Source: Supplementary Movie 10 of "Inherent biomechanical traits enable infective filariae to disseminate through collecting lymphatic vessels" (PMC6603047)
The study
The authors inject infective third-stage larvae of the filarial nematode Litomosoides sigmodontis into mouse skin and use live imaging to study how the larvae move through the tissue and how they interact with its vessels.

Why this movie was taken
It is part of the intravital imaging of the ear of living, anaesthetised mice (female BALB/c in these experiments). The ventral skin and cartilage are partly removed to expose the dorsal dermis, which is stained with an antibody to collagen IV (green), a component of the basement membrane around vessels. Larvae labelled with the red dye TRITC are injected into the dorsal dermis at the ear tip, and the exposed skin is filmed with a fluorescence stereomicroscope. Only the green signal is seen in the first and last frames, so a larva may not be directly visible. The view is a single horizontal strip with black above and below. No clock or scale bar is seen in these frames; the frame interval is not known.

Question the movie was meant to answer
Do the collagen IV-stained structures change shape or position while a larva moves in the skin, and if so, where and how?

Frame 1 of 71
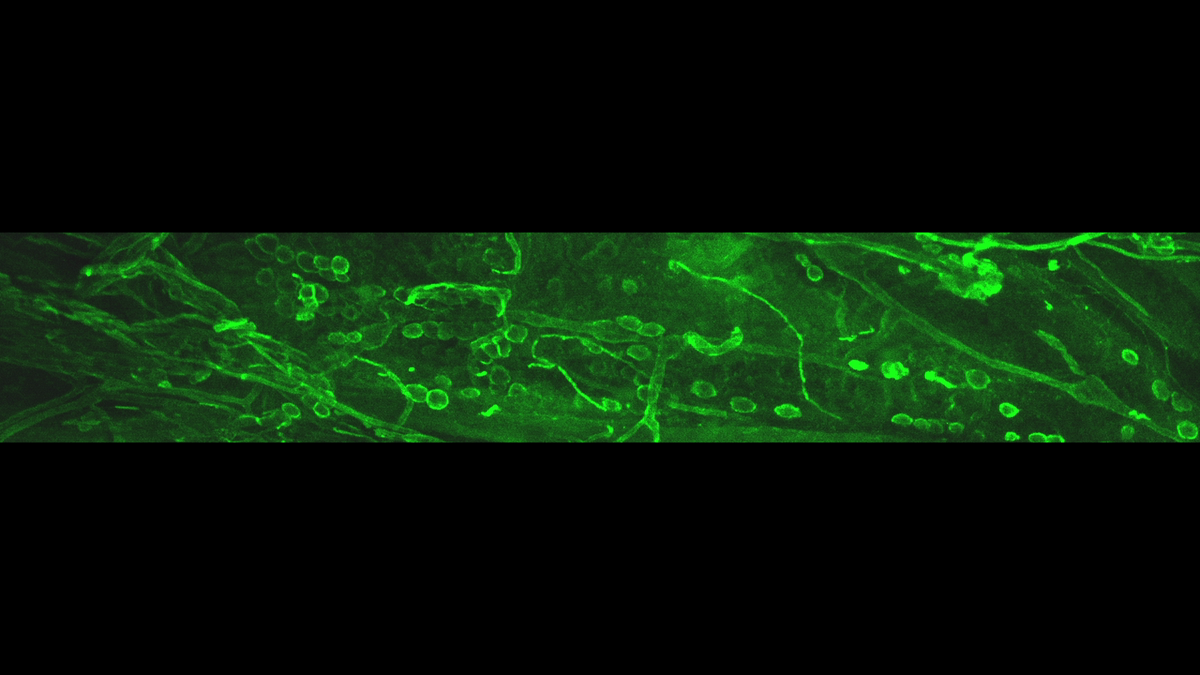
The exposed dorsal dermis of the mouse ear is a collagen-rich connective tissue threaded by blood vessels, lymphatics, nerves and fat cells, and the collagen IV antibody outlines those that carry a basement membrane. This thin sheet of collagen IV and laminin anchors endothelium and gives small vessels much of their mechanical strength. Blood vessels and collecting lymphatics are normally well wrapped, whereas initial lymphatics have a sparse, discontinuous sheet and loose, flap-like junctions that admit fluid and cells, so they may stain weakly here.

At this moment the network looks intact. Branching, double-edged tubes run through the tissue and crowd together at one end of the strip. The round rings, single or in rows, are probably adipocytes, each enclosed in its own basement membrane. Thin single strands could be capillaries or small nerves. In the close-up, a short tube narrows along its length and seems to stop abruptly beside a longer vessel; it may be a blind end, a cut vessel or one leaving the focal plane. The dense clumps may be matrix torn during dissection or trapped antibody.

No larva is identifiable, so this is a baseline: a migrating larva should reveal itself by pushing, stretching or widening these structures locally, unlike whole-tissue drift.

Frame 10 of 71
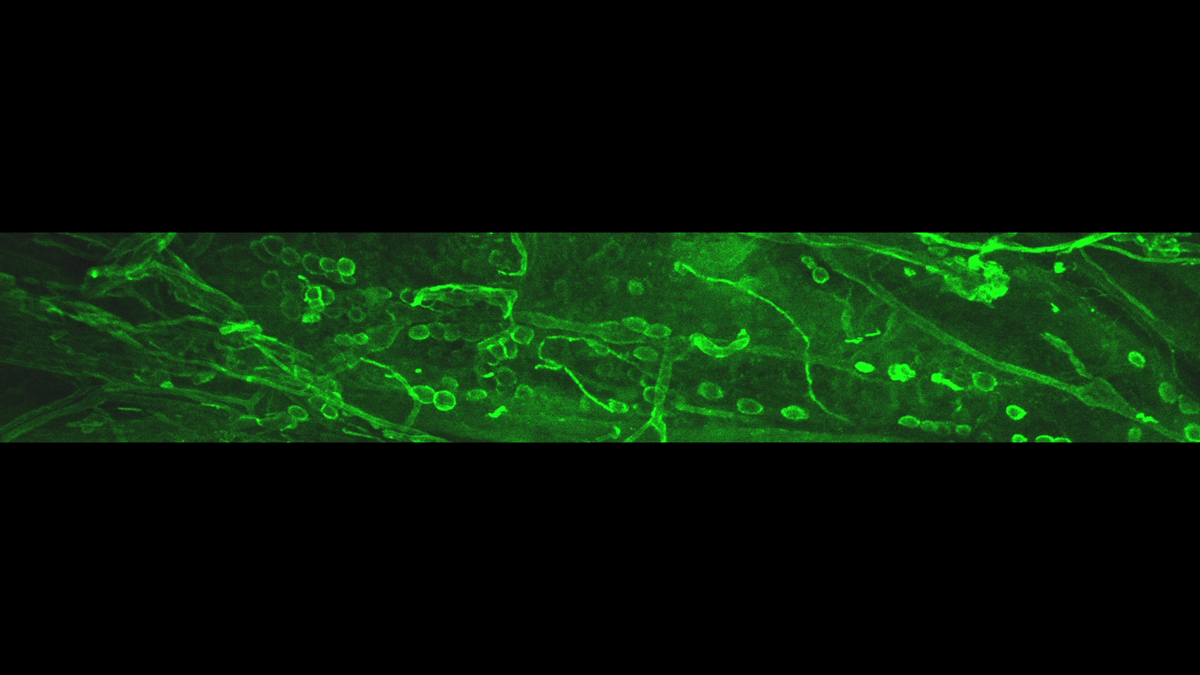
The dermis keeps its architecture over this interval and shows no local deformation that would point to a larva pushing through it. Vessels, adipocyte-like rings and matrix clumps all creep in the same direction by nearly the same amount, about 16 µm in three minutes, keeping their spacing and outlines. Because free fragments move along with anchored vessels, this is probably slow settling of the exposed ear or stage drift rather than a force generated inside the tissue. A larva wedged between collagen bundles would be expected to spread neighbouring structures apart or bend one vessel relative to the next.

The short tapering tube moves with the longer vessel beside it and keeps both its calibre and its abrupt end, so that end is a stable feature, though whether it is blind, cut or out of focus remains open. Collagen IV alone cannot place the larva, but the same recording with its TRITC channel (Supplementary Movie 9) shows none in this stretch of dermis yet. These frames therefore show how the tissue behaves without a larva.

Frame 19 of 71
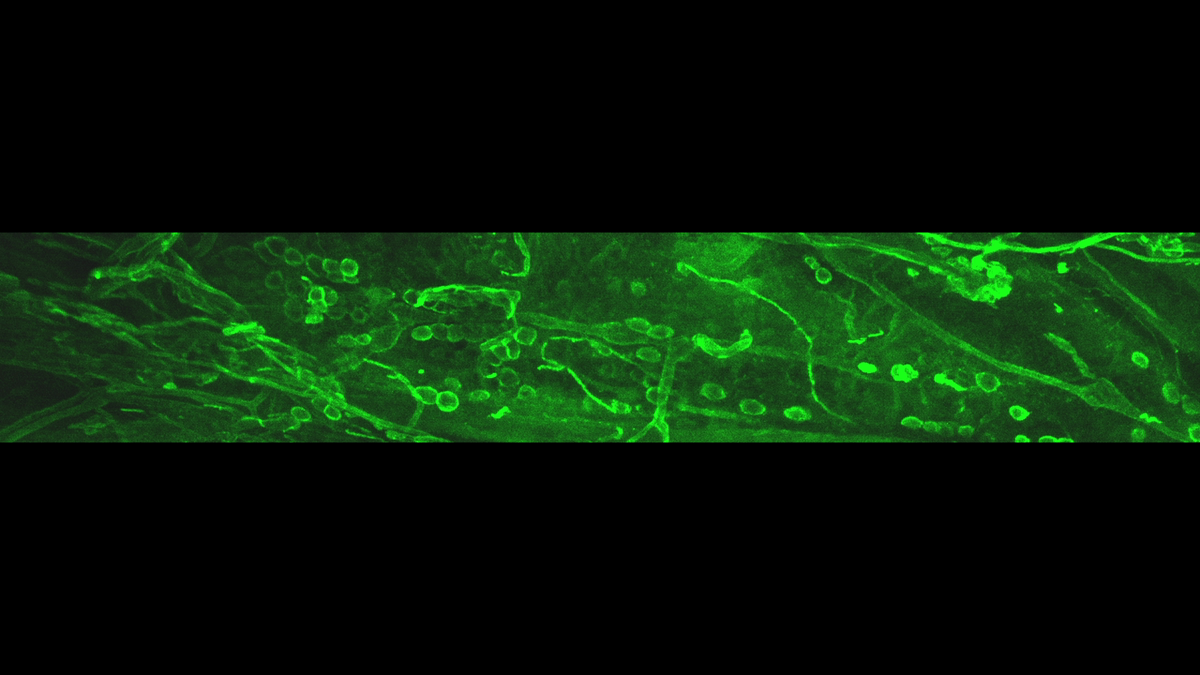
The dermis now has a larva in it. Collagen IV does not mark the animal, but the TRITC channel of the same recording (Supplementary Movie 9) shows it entering by the converging vessel bundle at frame 14 and advancing its front about 480 µm in the next 41 seconds, roughly 12 µm/s. It threads the gap between the row of adipocyte-like rings and the ring cluster below it, then nearly stops there with its body thrown into waves.

The stained tissue yields only slightly. From frames 15 to 19 the rings touching the larva shift by about 2 to 3 µm relative to their neighbours, while tissue away from it keeps only the shared creep. The bundle it skirted is not visibly spread. Larvae of this species are known to be 750 to 800 µm long but only 10 to 12 µm thick (PMC5438187), so one can probably slip between soft fat cells by denting them briefly.

At the far end, a dark band with faint edges, perhaps a thin-walled lymphatic or a cleft, is unchanged; the larva is not there.

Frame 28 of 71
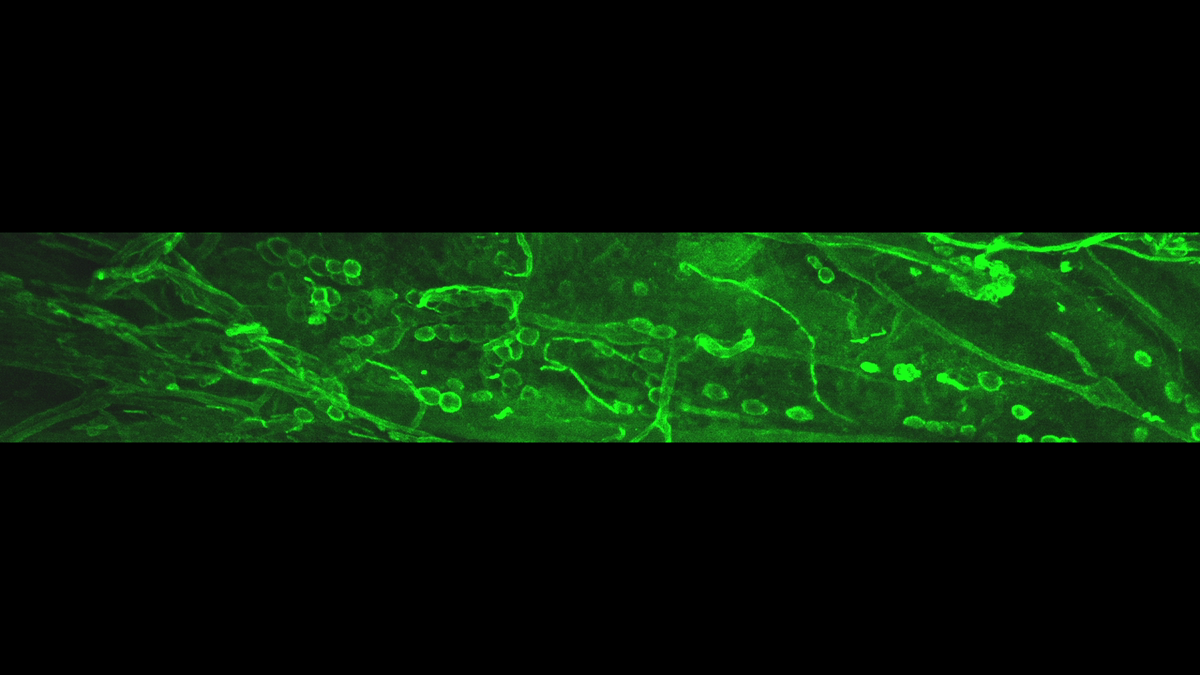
The larva works against the fat cells before breaking forward. In the TRITC channel of the same recording (Supplementary Movie 9) its front gains only a few tens of micrometres up to frame 24 while body waves run along it; it then pulls back about 160 µm at frame 25, looping its rear, and from frame 26 to 28 drives its front forward by more than 500 µm.

The stained dermis registers the struggle. A hazy cell near the front shifts by about 3 µm at frame 24, and rings beside the looping rear by 2 to 3 µm at frame 25. By frame 28, when the body has left them, the rings have their outlines back, so the deformation is elastic at this scale.

By frame 28 the front half of the larva lies along a pale, wide collagen IV tube beneath a pair of rings. It may be inside a weakly stained vessel or simply following its outside; the projection cannot tell. The long vessel by the matrix clump, far from the larva, keeps its calibre, curve and distance from the clump.

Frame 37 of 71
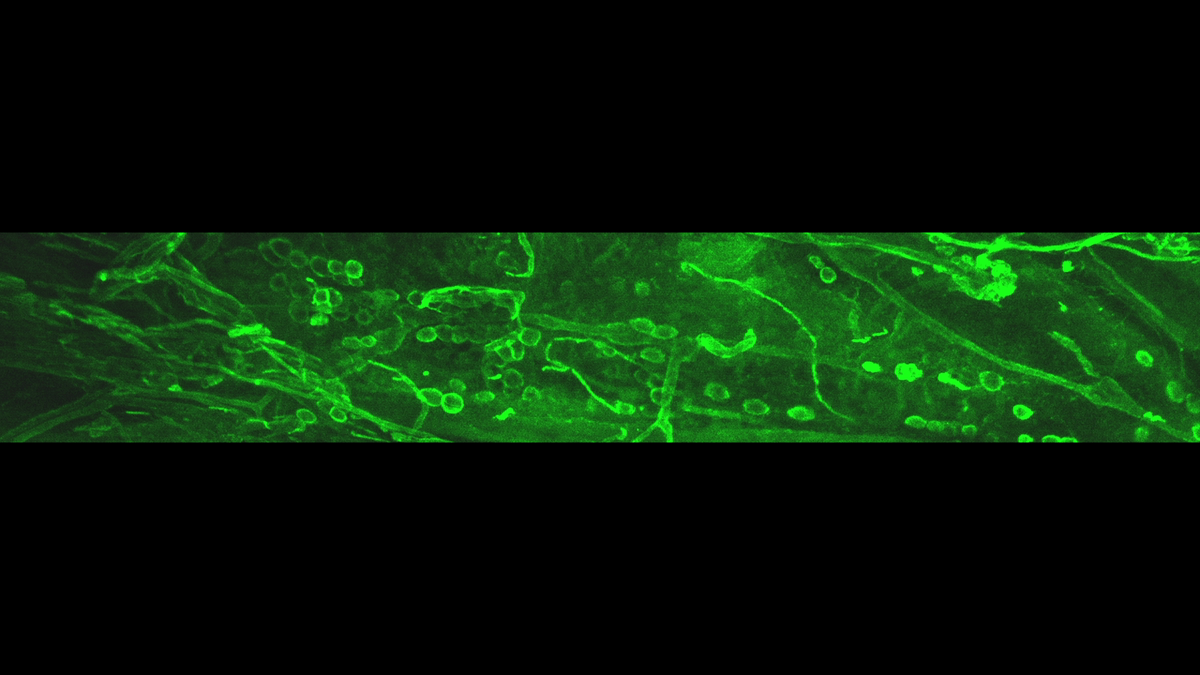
The larva now crosses the middle of the dermis and bends the stained tissue visibly for the first time. The TRITC channel of the same recording (Supplementary Movie 9) shows its front covering about 500 µm between frames 28 and 29, near 24 µm/s, along a pale band with faint edges. It passes the short curved body and the slender strand, pauses at frames 30 to 32, then pushes on along a row of adipocyte-like rings.

While the body undulates against the band, the band's edges shift by 2 to 4 µm. At frame 33 the larva coils round one bright ring, and the band's lower edge beside it is pushed outward by about 8 to 9 µm; half of that remains at frame 34, and at frame 35 it is back in place. Recovery within about 40 seconds means the matrix is stretched elastically rather than torn. The strand crossing the path shifts by about 1 µm or less and the ring itself keeps its outline.

The band may be a thin-walled vessel serving as a track, since movement is fastest along it, but that is a guess. By frame 37 the larva's front has passed the long vessel and the tip of the tapering tube.

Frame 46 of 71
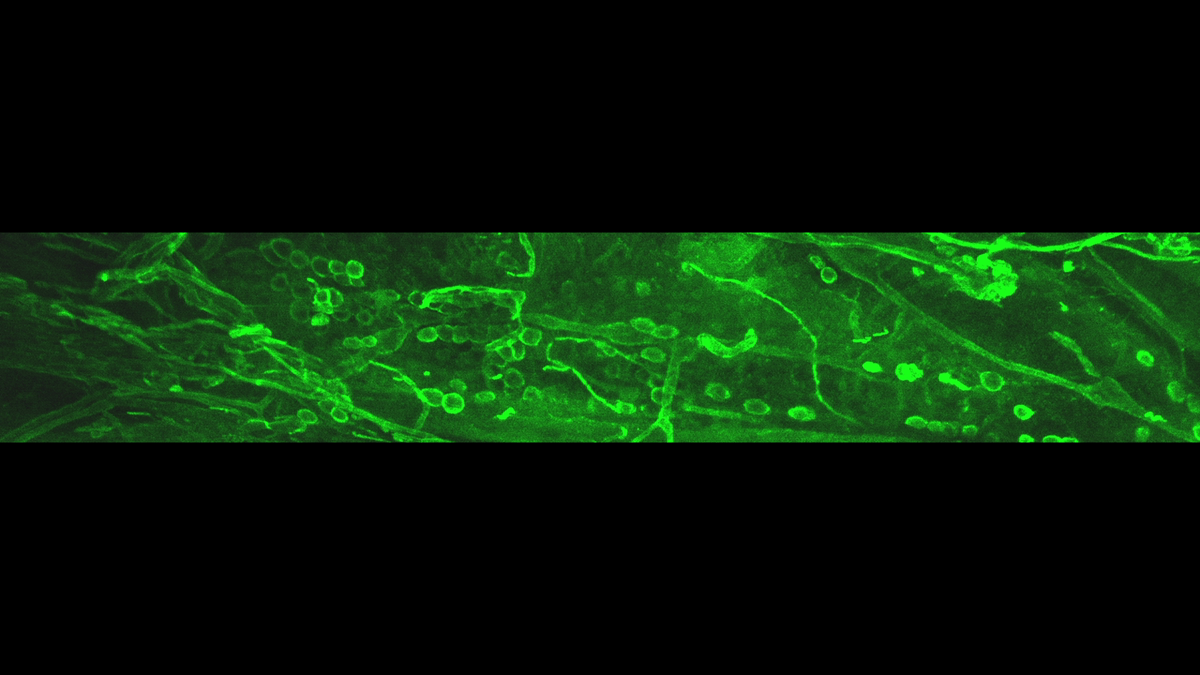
The larva lies across the long vessel, yet the vessel hardly yields. In the TRITC channel of the same recording (Supplementary Movie 9) its body runs almost straight from the last ring of the row, over or under the vessel and past the tip of the tapering tube, toward the dark band. The rear advances by about 200 µm, mostly by frame 42, then almost halts, so movement is far slower than on the previous stretch. The front grows faint beyond the outermost ring, probably because it is dipping deeper.

Where the two cross, the vessel's edges stay within about 1 µm sideways and its calibre holds. A brief apparent slip along its length at frame 43 is too uncertain to read as traction. A straight larva sliding above or below a vessel would press on it less than one coiling against it, so this crossing is probably not an entry: the larva's course runs across the vessel, not along it.

The converging bundle, which the larva has left behind, keeps its branch angles and fine strands, and the shared creep has fallen to about 2 µm.

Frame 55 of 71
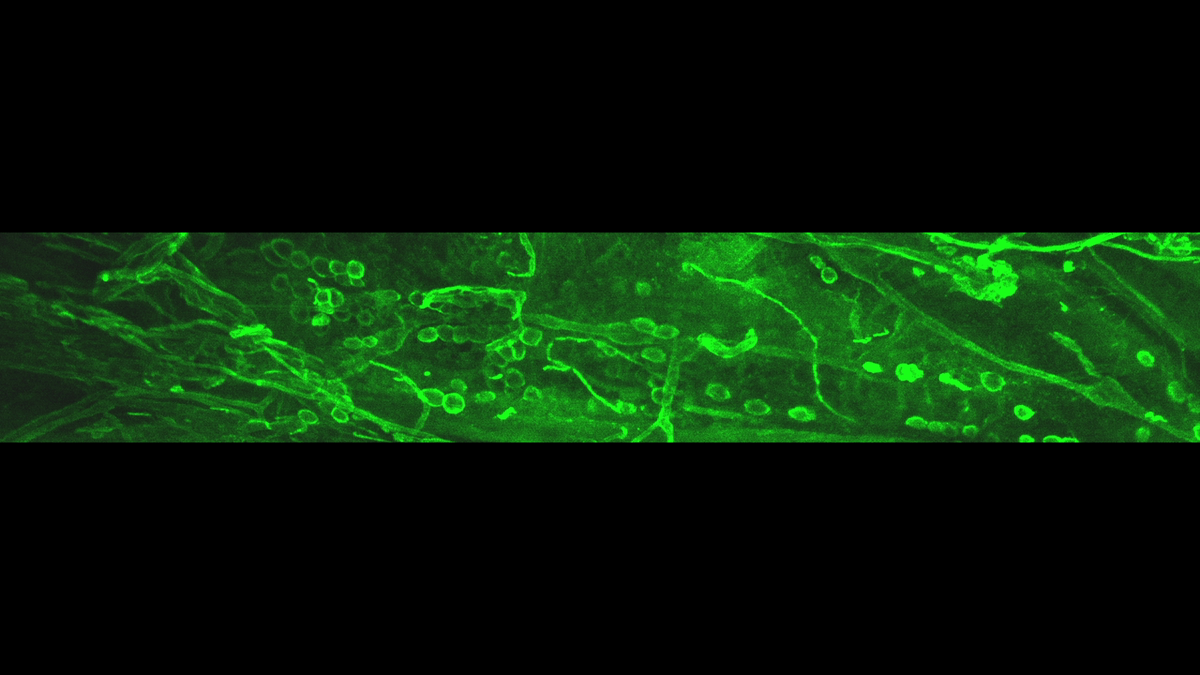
The larva is leaving view at the dark band while the dermis around it stays almost still. The TRITC channel of the same recording (Supplementary Movie 9) shows the rear crossing the long vessel and gaining roughly 200 µm in three minutes, about 1 µm/s, as body waves return around frames 51 to 53. The front does not emerge beyond the band; it stays faint there while the visible body shortens, so the larva is probably heading deeper, though out-of-focus signal hides how far.

The stained structures scarcely respond. The long vessel stays within about 1 µm sideways, and the strand, the adjacent ring and the faint threads projecting into the dark band keep their places. If the band is a thin-walled lymphatic, the threads may be sparse basement membrane on its wall; if it is a cleft, they may be matrix fibres bridging it. Their stillness does not show that the larva avoided the band, because a slender animal passing beneath them, or through a roomy space, need not move them.

The creep shared by the whole tissue is now only about 1 µm over the interval.

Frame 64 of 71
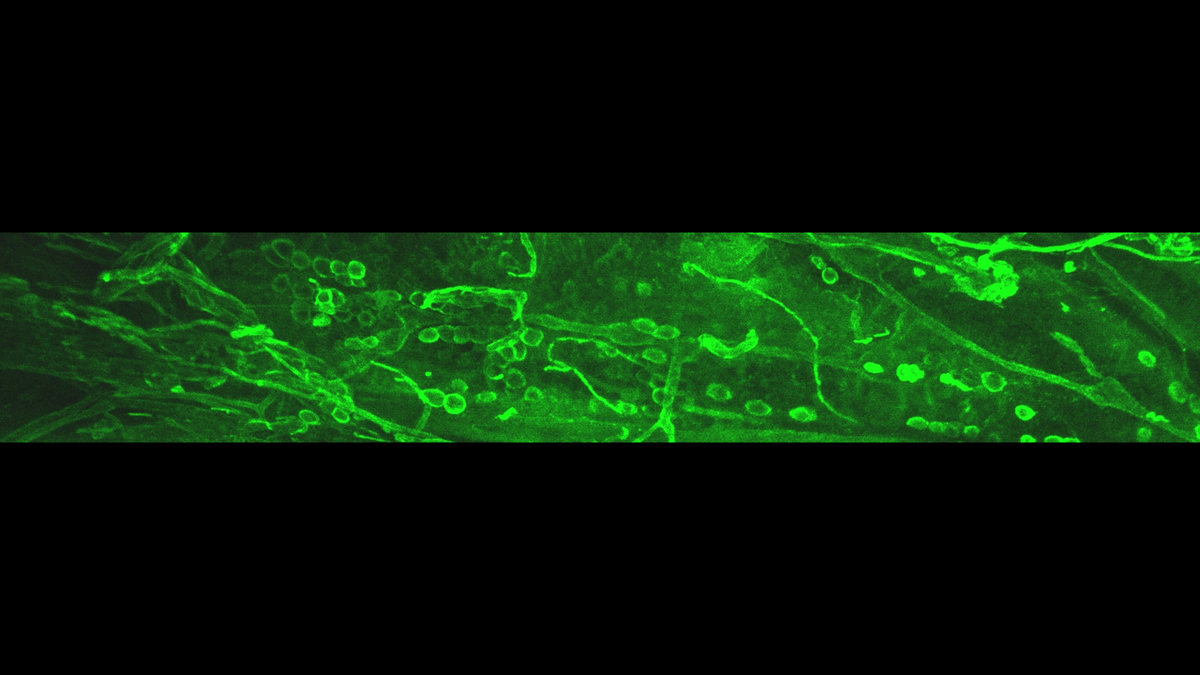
The larva stalls, and the dermis shows almost no response. In the TRITC channel of the same recording (Supplementary Movie 9) its visible rear stays beside the tip of the tapering tube, wriggling without steady progress, while its front remains faint at the dark band. Tissue touching it shifts by 2 to 3 µm at most, close to the limit of detection, and the shared creep is of the same size.

The short, curved, blunt-ended body beside the branching vessel looks somewhat worm-like but is not the larva. It is only about 150 µm long and keeps its bend, width and ends throughout, and the larva has already passed it. Infective larvae of this species are known to be 750 to 800 µm long and 10 to 12 µm thick (PMC5438187). Its strong collagen IV staining, with brighter edges, better suits a cut or looping vessel segment, or a skin appendage remnant, wrapped in basement membrane. The fine strand above it likewise keeps its bends and its frayed end.

This steadiness also argues against vessel constriction or progressive tissue swelling here.

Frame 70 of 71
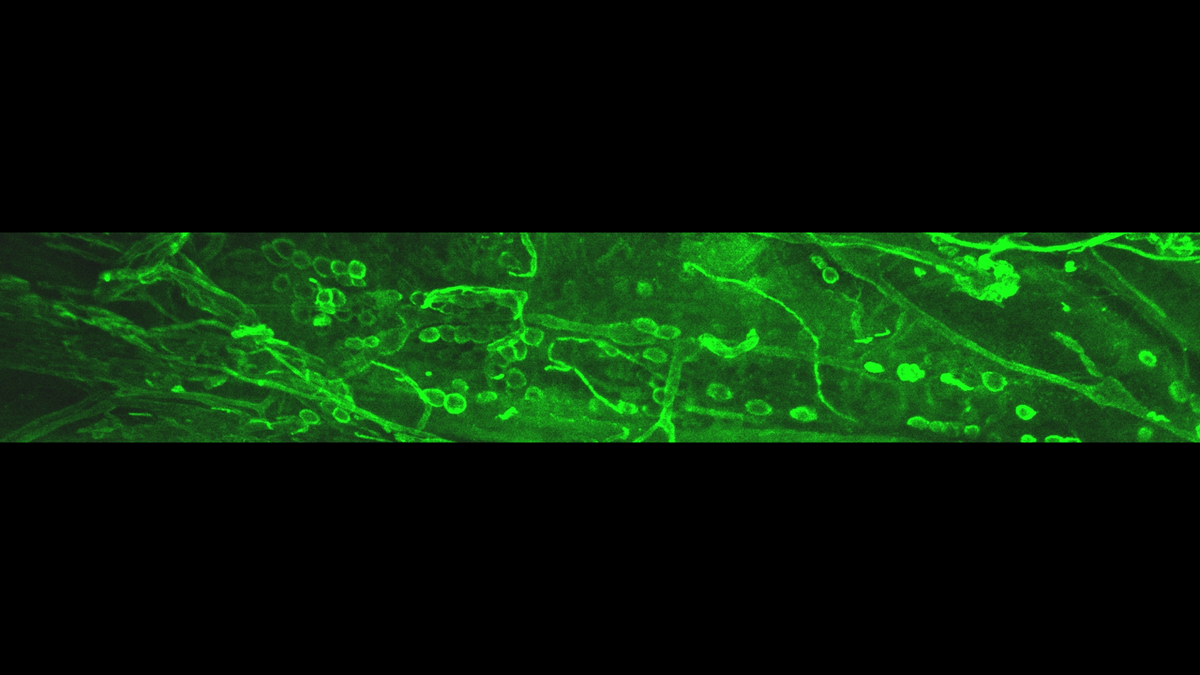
The dermis did not visibly change in these last frames, although the larva is still there. In the TRITC channel of the same recording (Supplementary Movie 9) its rear still wriggles by the tip of the tapering tube without advancing, and the rest fades toward the dark band. The long vessel beside the matrix clump keeps both edges, its calibre and the faint side branch that joins it. Farther along it flares into a short, triangular widening that also stays constant. A larva passing inside would probably make a bulge that travels along the wall, so this fixed flare is more likely a branch point, a valve region or a flattened part of the vessel.

Across the recording, the larva left no lasting mark on the stained network at this resolution: the rings and the pale band that were pushed aside as it passed stand where they stood before, apart from the slow creep of about 40 µm shared by the whole tissue. Basement membranes along its path therefore appear to have been displaced elastically, although small tears, or changes above and below this depth, would not be seen.

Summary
The dermis is a soft collagen sheet threaded by vessels. Collagen IV, anchored to laminin in basement membranes, supports endothelium and encloses adipocytes, so the stained network acts as a passive strain gauge for a larva pushing between matrix fibres. Initial lymphatics have less basement membrane but can still be seen, dimly, with this staining (PMC3581585).

The larva is invisible in this movie, but Supplementary Movie 9 shows the same recording, frame for frame, with the TRITC channel, a clock (20.7 s per frame, about 24 minutes in all) and a scale. A single larva enters at the vessel bundle at frame 14, stalls among adipocyte-like rings until frame 26, crosses the middle of the strip in bursts of up to about 24 µm/s, passes the long vessel at frames 34 to 55, and fades at the dark band, its rear still wriggling in view at frame 70.

The tissue answers in two ways. A slow common displacement of about 40 µm, more than half of it by frame 19 and over four fifths by frame 37, probably reflects settling of the exposed ear or drift; it began before the larva arrived. On top of it are small, brief, local deformations that travel with the larva and recover. No vessel showed clear constriction, dilation or a travelling bulge.

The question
Yes: structures next to the larva change shape and position, but only slightly and for a short time. Rings shift by 2 to 3 µm at frames 15 to 19 and again, with a hazy cell, by about 3 µm at frames 24 and 25. The edges of the pale band move by 2 to 4 µm at frames 30 to 32. The clearest case is frame 33, when the larva coils round a bright ring and pushes the band's lower edge outward by about 8 to 9 µm; half remains at frame 34 and none is measurable at frame 35. The long vessel, which the larva crosses, stays within about 1 µm sideways, and the bundle is not spread. Pushing happens mainly where the body bends or coils; straight sliding leaves little trace. Deformations shorter than 20 seconds, or above and below this depth, could be missed.

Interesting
First, the larva alternates long stalls with bursts, and its fastest run follows pale, wide collagen IV tubes. These may be thin-walled lymphatics used from inside or as a track outside, or the match may be chance. I am sure of the alternation, not of the cause. Staining for LYVE-1, podoplanin and CD31, with optical sections, would show whether the body lies within a wall.

Second, the pushed band edge returns within about 40 seconds, which suggests elastic give rather than digestion or tearing. Higher resolution imaging of basement membrane before and after a passage would test for small holes.

Third, the shared creep is uneven: the bundle end also moved sideways by about 15 µm, against about 5 µm near the flared vessel, while the middle travelled slightly less along the strip than either end. That could be slight viscoelastic relaxation after dissection or a tilt or rotation of the ear. The staining also brightens by roughly a fifth, so focus may have changed too. Larva-free ears would separate these.

Fourth, the long vessel has a fixed triangular flare. It may be a branch point, a flattened segment or a lymphatic valve region; collectors are known for valves and uneven diameter (PMC6978462). PROX1 staining and a flow tracer would help identify it.

